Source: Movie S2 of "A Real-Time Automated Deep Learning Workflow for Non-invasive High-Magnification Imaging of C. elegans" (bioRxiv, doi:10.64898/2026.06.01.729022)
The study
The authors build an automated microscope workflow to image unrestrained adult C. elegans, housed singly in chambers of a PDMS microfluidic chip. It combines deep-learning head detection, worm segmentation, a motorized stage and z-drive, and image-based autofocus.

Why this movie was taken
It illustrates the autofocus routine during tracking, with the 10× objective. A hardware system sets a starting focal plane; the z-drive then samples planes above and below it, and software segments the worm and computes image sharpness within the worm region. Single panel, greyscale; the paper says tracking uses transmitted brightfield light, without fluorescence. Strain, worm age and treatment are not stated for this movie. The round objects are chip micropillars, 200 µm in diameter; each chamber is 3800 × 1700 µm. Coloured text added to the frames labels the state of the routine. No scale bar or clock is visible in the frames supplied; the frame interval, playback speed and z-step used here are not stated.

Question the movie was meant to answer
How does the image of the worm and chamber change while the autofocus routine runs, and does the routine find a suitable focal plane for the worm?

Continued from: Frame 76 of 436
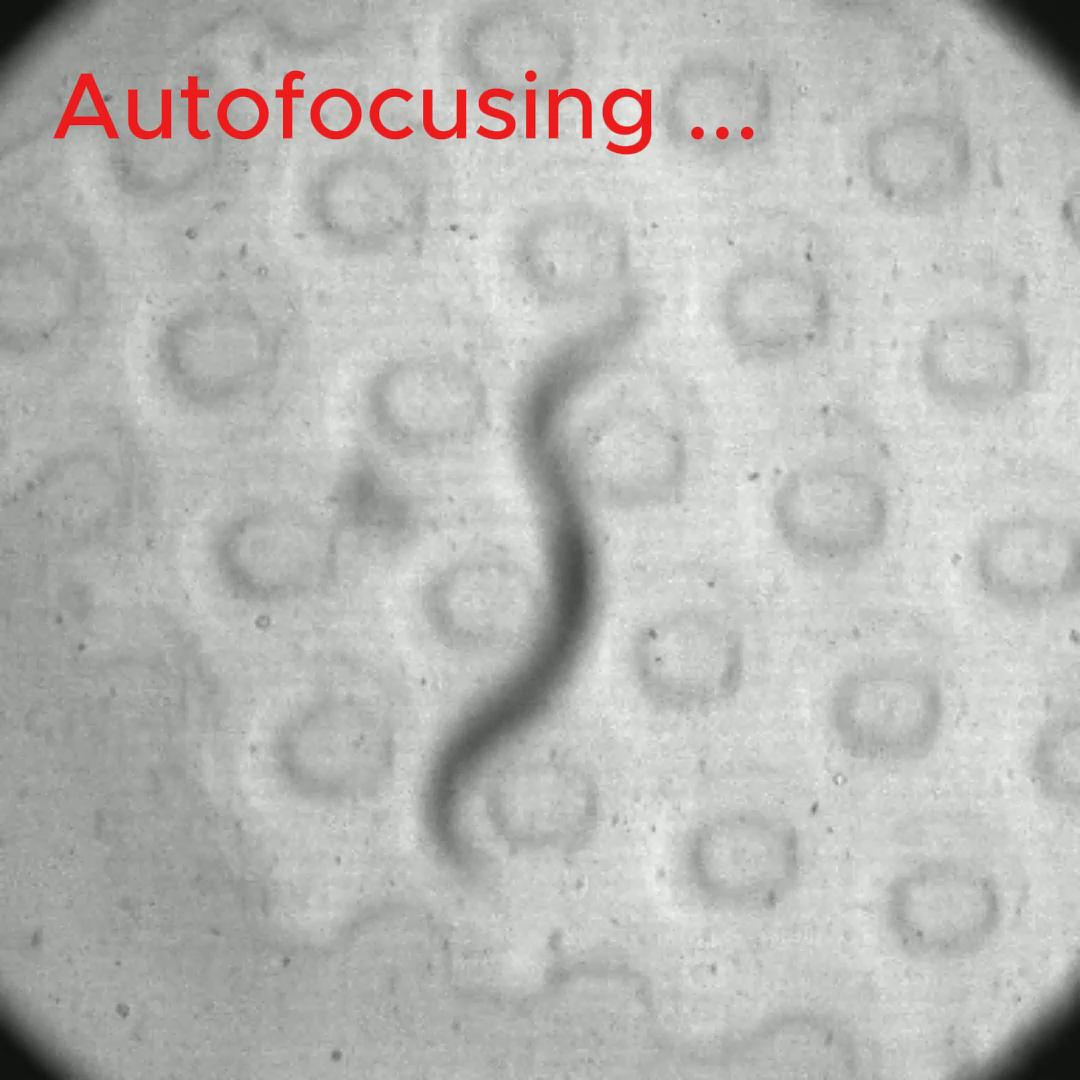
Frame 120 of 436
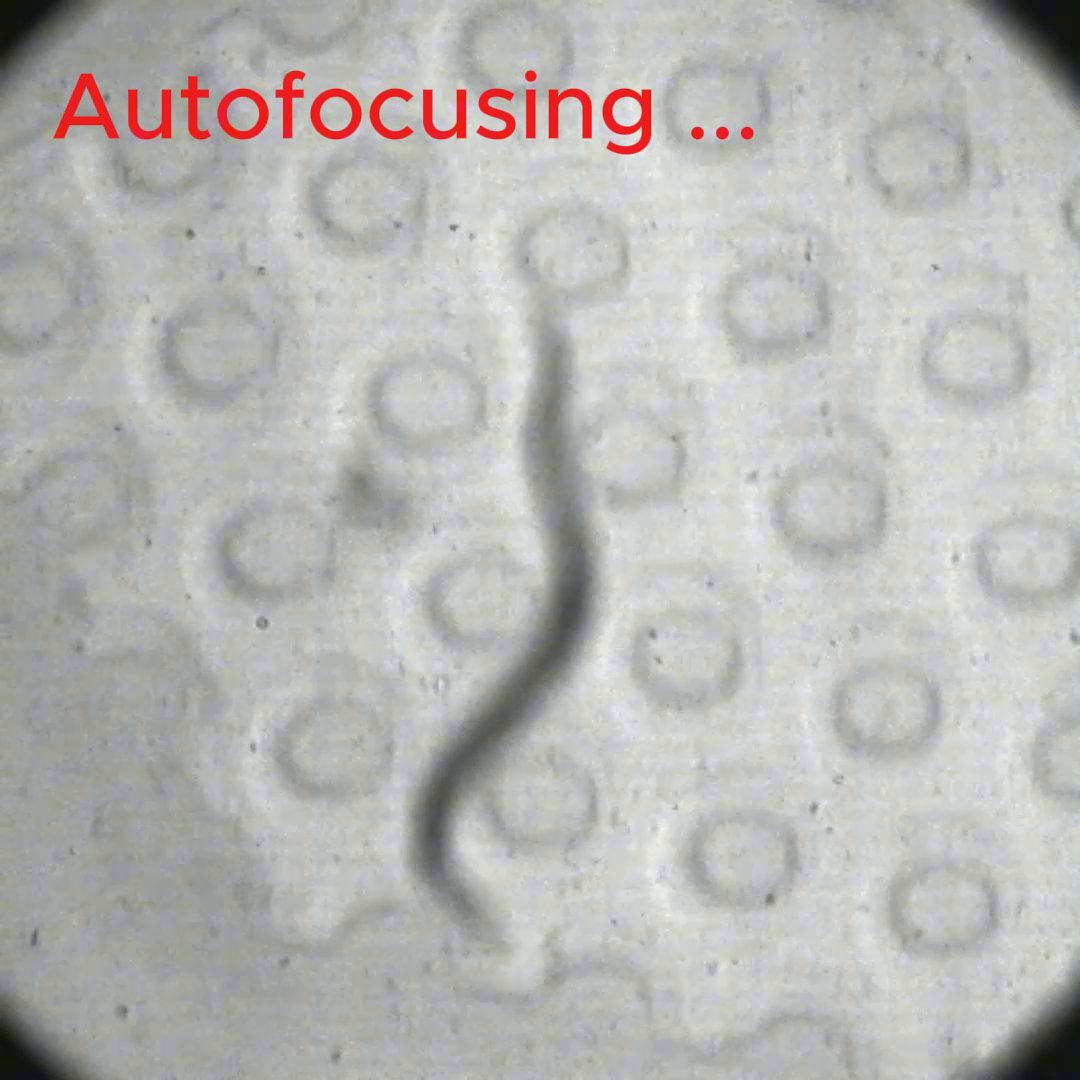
The worm is straightening overall and appears to slide a short way lengthwise. The end at the lower pillar leads, reaching past the post toward the chamber edge by roughly 130 µm, mostly early in this interval. Meanwhile the opposite end draws back slightly and the bends beside both posts shift a little the same way, so the body probably advanced along its own curve. Small undulations against the pillars could provide that thrust, though the midbody remains between the same posts.

The previously hooked end then swings back across, its tip moving nearly a pillar width, and finishes almost in line with the body. The bend behind it flattens, probably because shortened muscle on its inner side relaxes. This end briefly looks slender and pointed, as a tail would, which weakens the foraging-head reading; defocus could also thin it, so polarity stays open.

Post rings and body edges vary only slightly in sharpness, and internal anatomy remains unresolved: the routine is still searching.

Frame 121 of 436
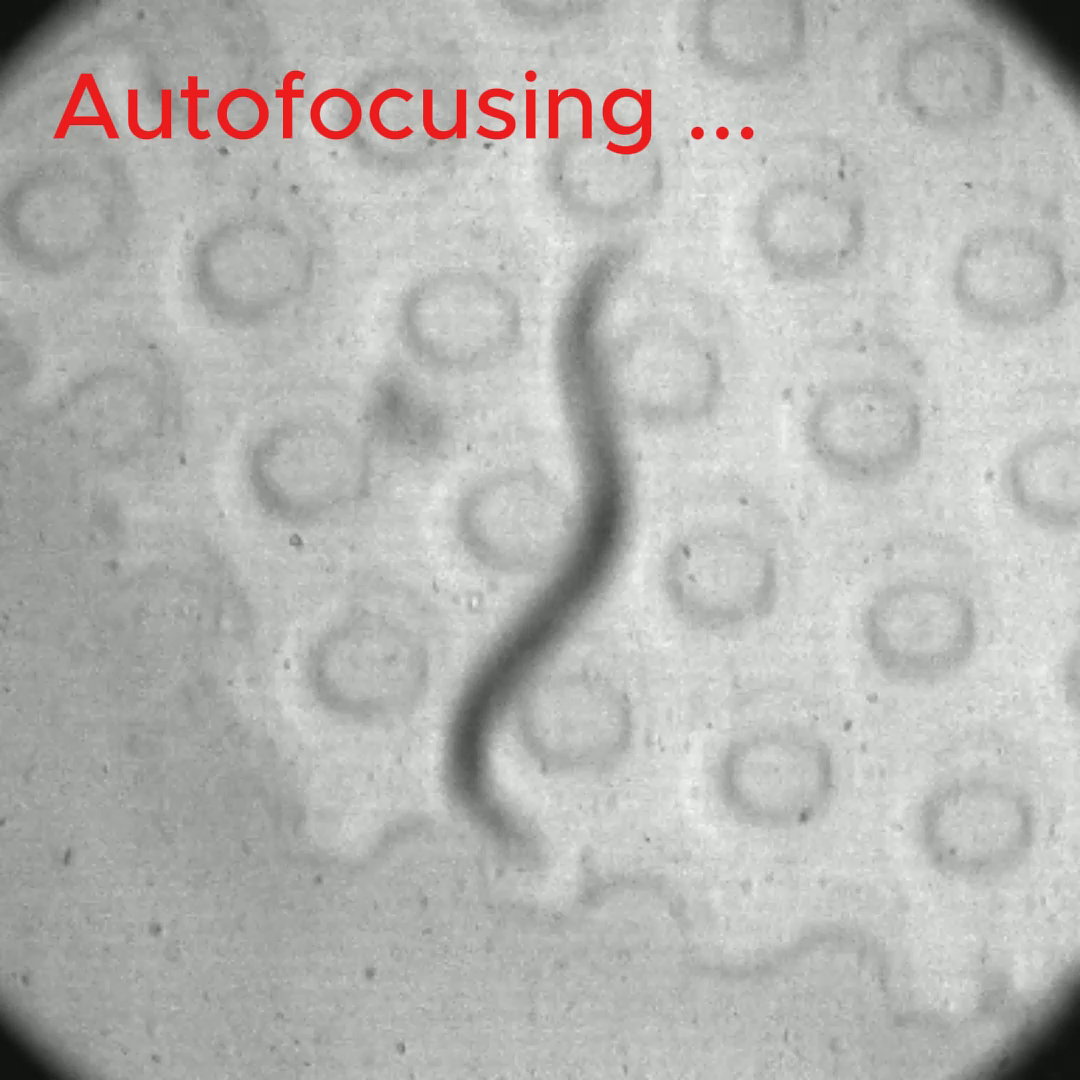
The worm bends its free end back toward the post it had earlier hooked around, while the rest of the body holds still. This end was almost in line with the body a frame ago; it now curves over the near side of that pillar, its tip displaced by about half a pillar width (roughly 100 µm) relative to the posts. Muscle on the inner side of this terminal bend has probably shortened again as the opposite side relaxed. The midbody and the end near the chamber edge keep their places among the pillars, so the lengthwise slide does not continue here; the common shift of worm and posts is the stage's.

So large a change in one frame means a quick flick or a gap in recording. Renewed sweeping is compatible with head foraging. The end also looks less slender than before, so its earlier tail-like taper was weak evidence. Body edges and post rings remain soft, with no pharynx or gut detail, so focus has not clearly improved.

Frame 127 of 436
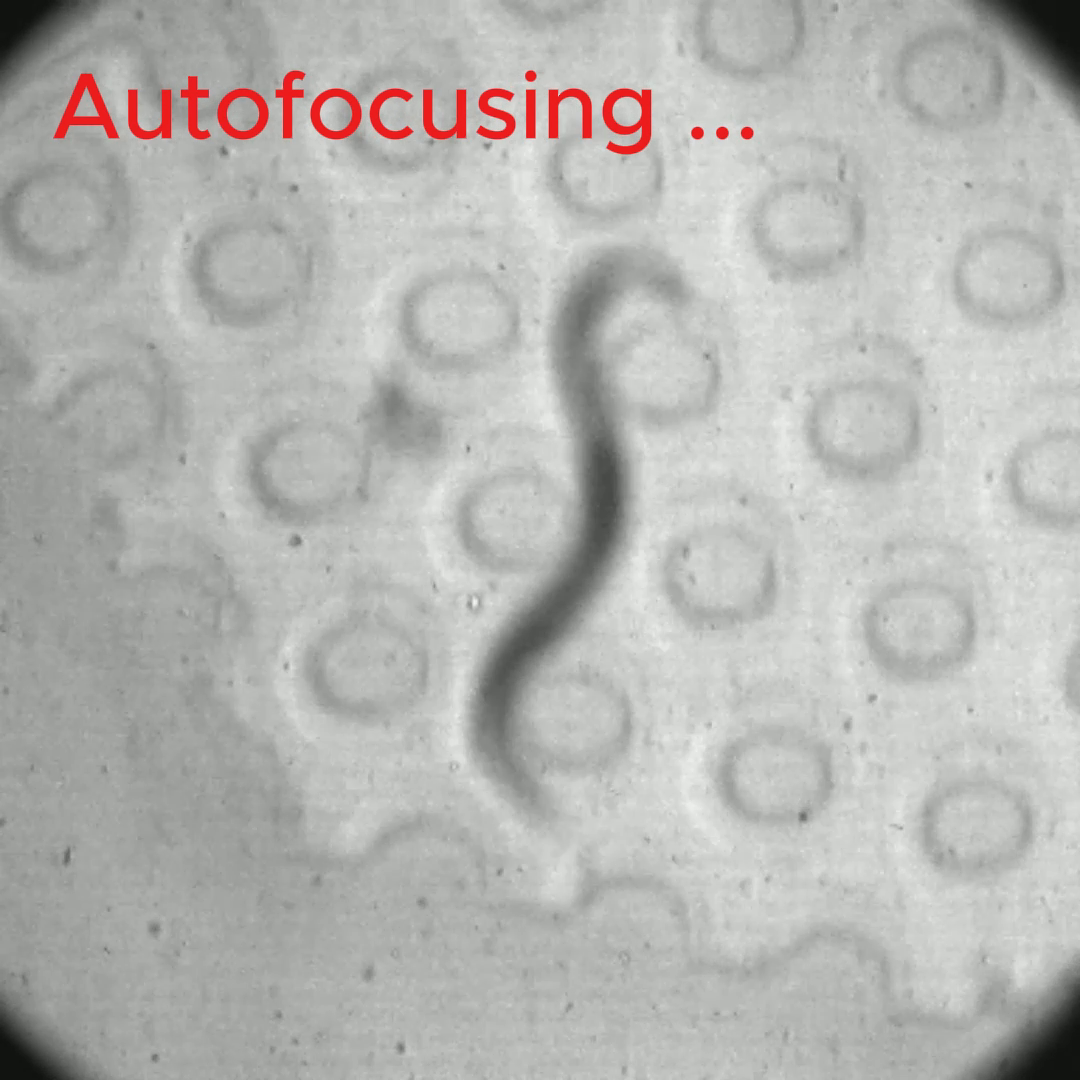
The worm is reversing its earlier lengthwise slide, shifting a short way back from the chamber edge toward its free end. That end first deepens its bend over the post, its tip moving roughly 130 µm, while the opposite end withdraws more gradually by about 70–80 µm. Because one end gains about as much reach as the other loses, and the bends between shift the same way against essentially fixed posts, this is probably a small displacement of the whole body as well as a terminal bend. The rear curve also closes in on its pillar, so muscle tone there may be pressing the body against the post for thrust.

A worm that slides one way and then back is switching direction, but without a visible pharynx the movement cannot be called forward or reverse.

The free end has regained contrast, while the midbody's shadow keeps the same breadth and the post rings are at most slightly clearer. Any focal change is therefore modest, and this plane does not yet suit the animal.

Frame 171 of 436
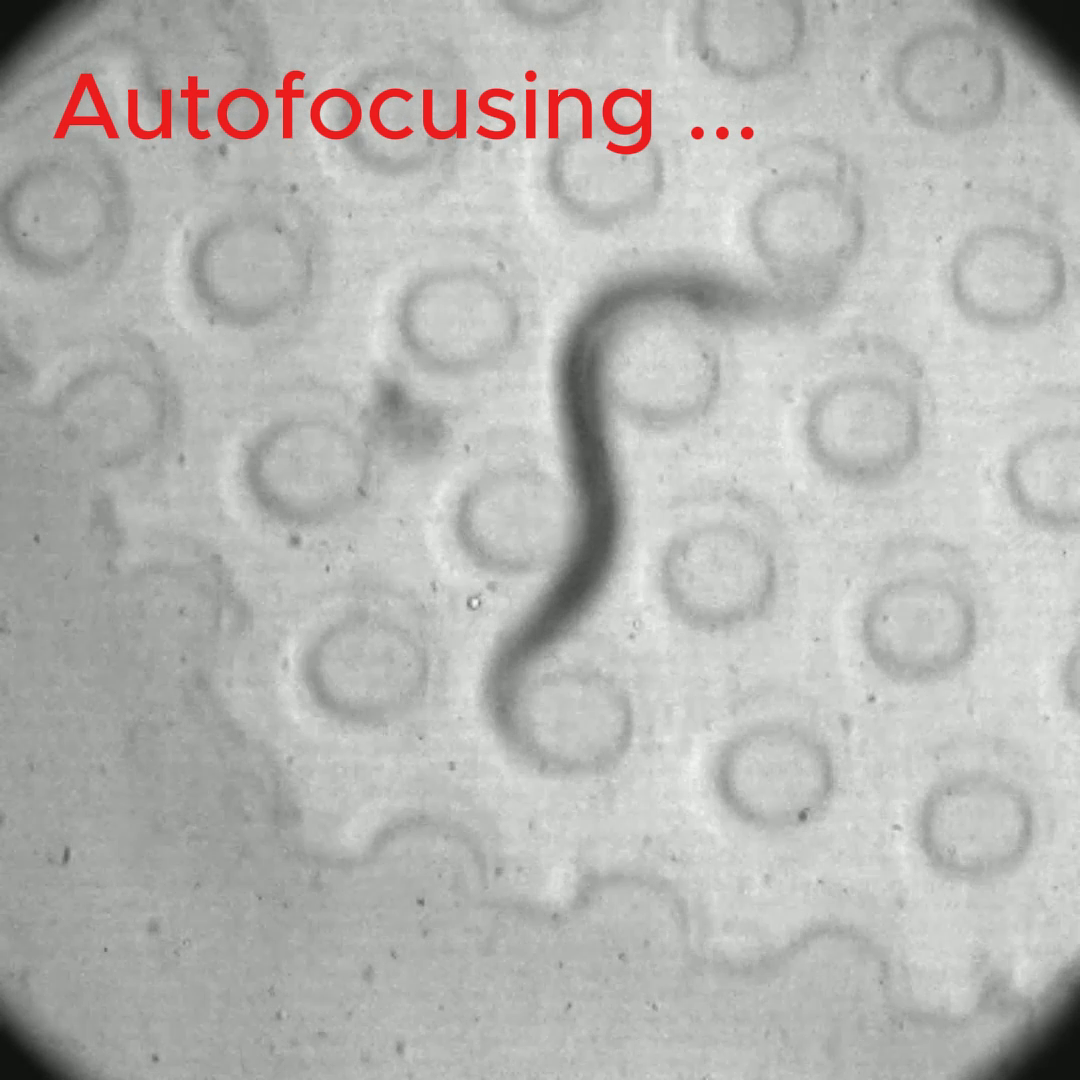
The worm is now crawling, drawing its body lengthwise toward the free end. This extends the backward shift of the last note and favours true displacement over a terminal bend. The end near the chamber edge withdraws steadily by roughly 100 µm until it curls around its post. Meanwhile the dark, probably gut-filled midbody creeps forward through bends that stay in place among the fixed pillars. Each segment follows the one ahead through the same curve, as expected when bends pass along the body wall muscle and the posts resist side-slip.

The free end first hooks further down over its post, then lifts and swings quickly out to the next pillar, where it stays. Its tip ends about 250 µm from its starting point, through both slide and swing. A sweeping, leading end favours a head, but a tail-first reversal remains possible without a visible pharynx.

Body edges and post rings are slightly crisper, but the extended tip is faint, perhaps tilted out of plane, and the anatomy stays unresolved, so focusing continues.

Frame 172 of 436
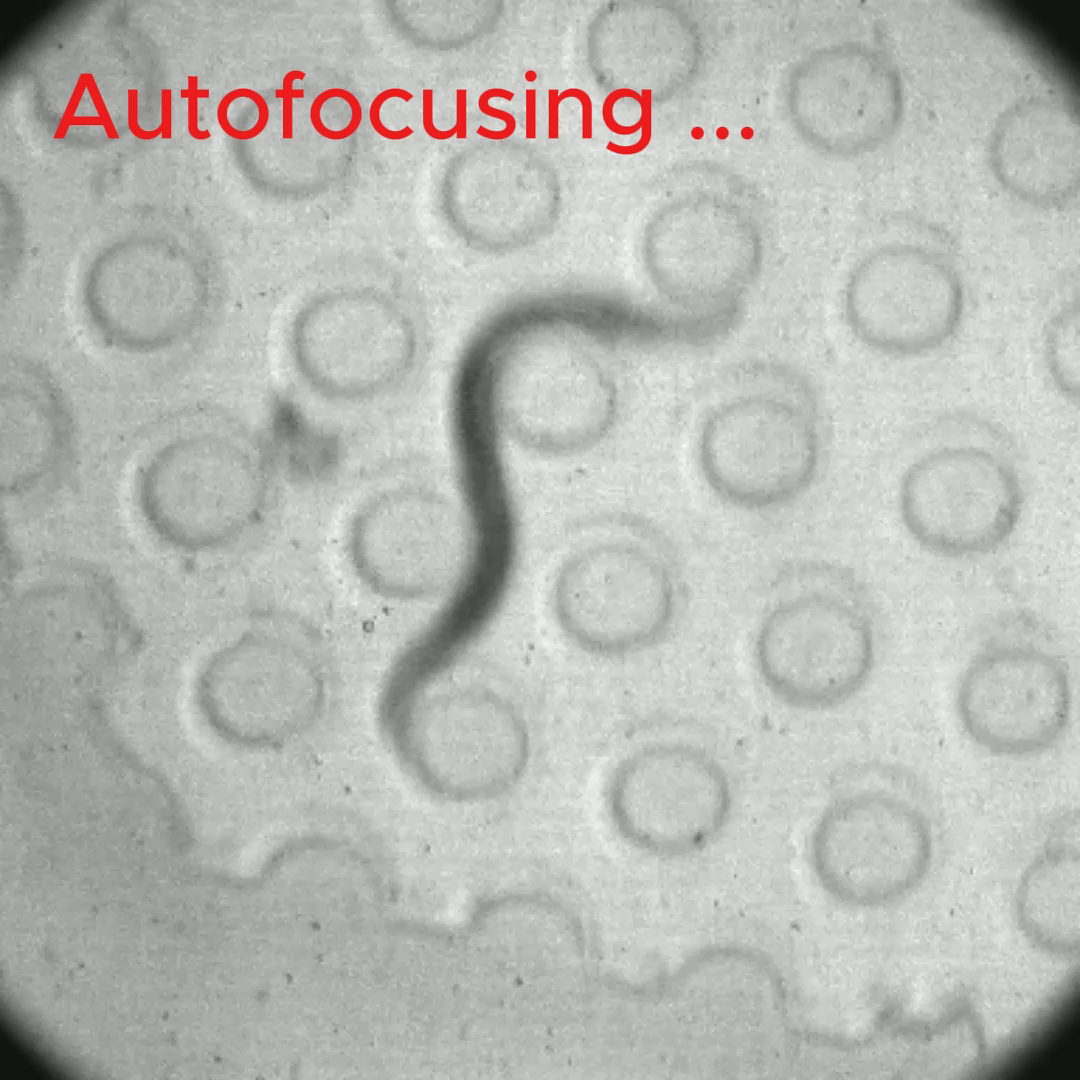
The worm holds its posture while the stage carries it about a pillar width, bringing its midbody close to the field centre, probably a tracking correction for the crawl just seen. Worm and posts shift together: the midbody keeps its bends between the same pillars and the trailing end stays curled against its post. Lengthwise crawling is therefore not resolved across this single step, and body-wall muscle is probably maintaining the existing bends. That does not mean the worm has stopped, because the time between frames is unknown.

The leading end is easier to trace now, curving up along the near side of the neighbouring pillar. Its course is nearly unchanged, so the gain is probably in contrast, from a small focal change or a slight tilt of this thin, transparent end, rather than a new swing. The body margins and post rings remain soft and no pharynx is visible, so head and tail stay undecided and the routine has yet to find a suitable plane.

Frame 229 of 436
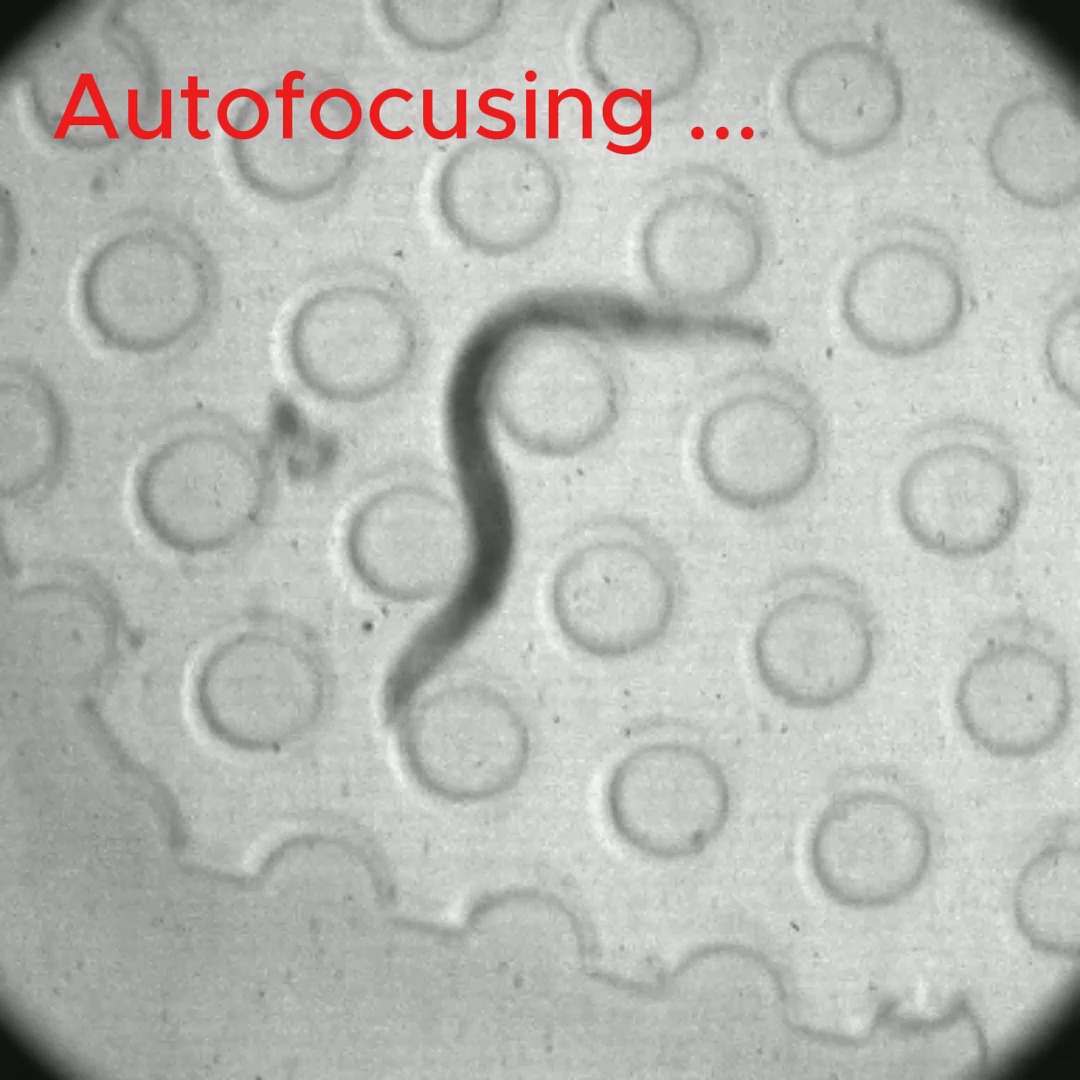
The worm is sweeping its leading end from side to side while the midbody stays braced between the same posts. The end first dips into the gap toward the lower neighbouring pillar, and the bend behind it deepens into a wide arch; the tip drops about 170 µm. It then swings back, curves briefly up along the upper pillar, and finishes nearly straight. Dorsal and ventral muscles near this end probably shortened in alternation. The trailing end draws in by only a few tens of micrometres along its post, so the earlier crawl has largely given way to local probing.

Repeated bends in both directions favour head foraging, although the end is slender like a tail and no pharynx confirms polarity.

The extended tip now has a distinct dark outline, and the post rings, chamber edge and nearby debris are clearer, consistent with a better plane. The midbody remains a soft silhouette without gut or cuticle detail, so the routine is still searching.

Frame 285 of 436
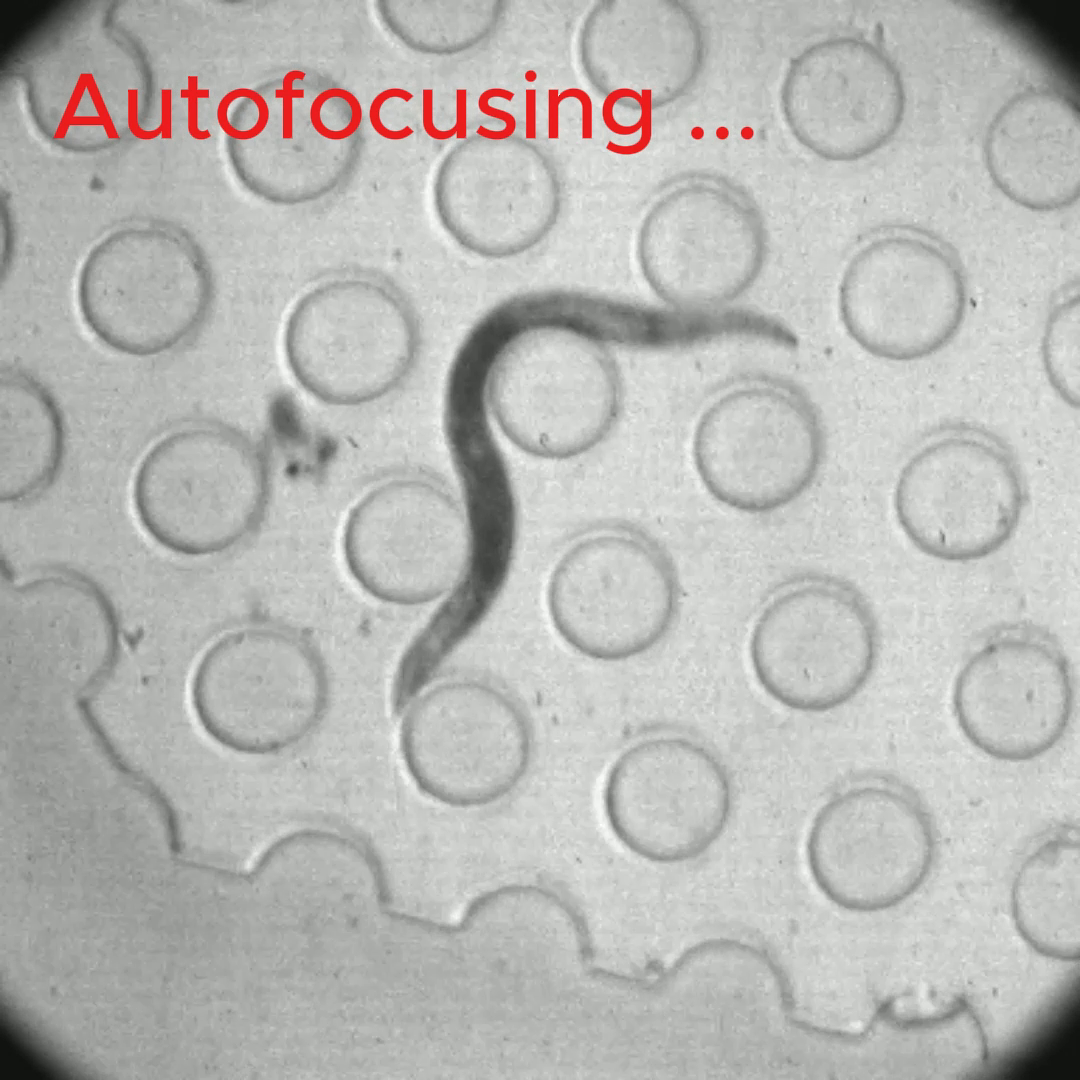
The worm keeps its midbody braced between the same posts and continues to probe with its free end. After a small lift and return, this end bends progressively up around the upper pillar, then swings back to lie nearly straight, its tip moving roughly 120–150 µm on the return. Muscle on the pillar side probably shortened to make the hook, then relaxed as the opposing side shortened. The trailing end stays against its post, so the worm does not clearly crawl.

The body is now more sharply outlined, with paler patches within the dark midbody and mottling in the trailing end. Gut granules, gonad or embryos could produce this texture, but none is identifiable. The free end keeps its fine taper in this better plane, so defocus alone does not explain it. Both the head and the tail of C. elegans narrow toward their tips, so taper cannot settle the polarity, while repeated sweeping favours a head; no pharynx is visible to confirm it. Post rings and chamber edges are crisper too: the routine is approaching a useful plane but is still labelled as running.

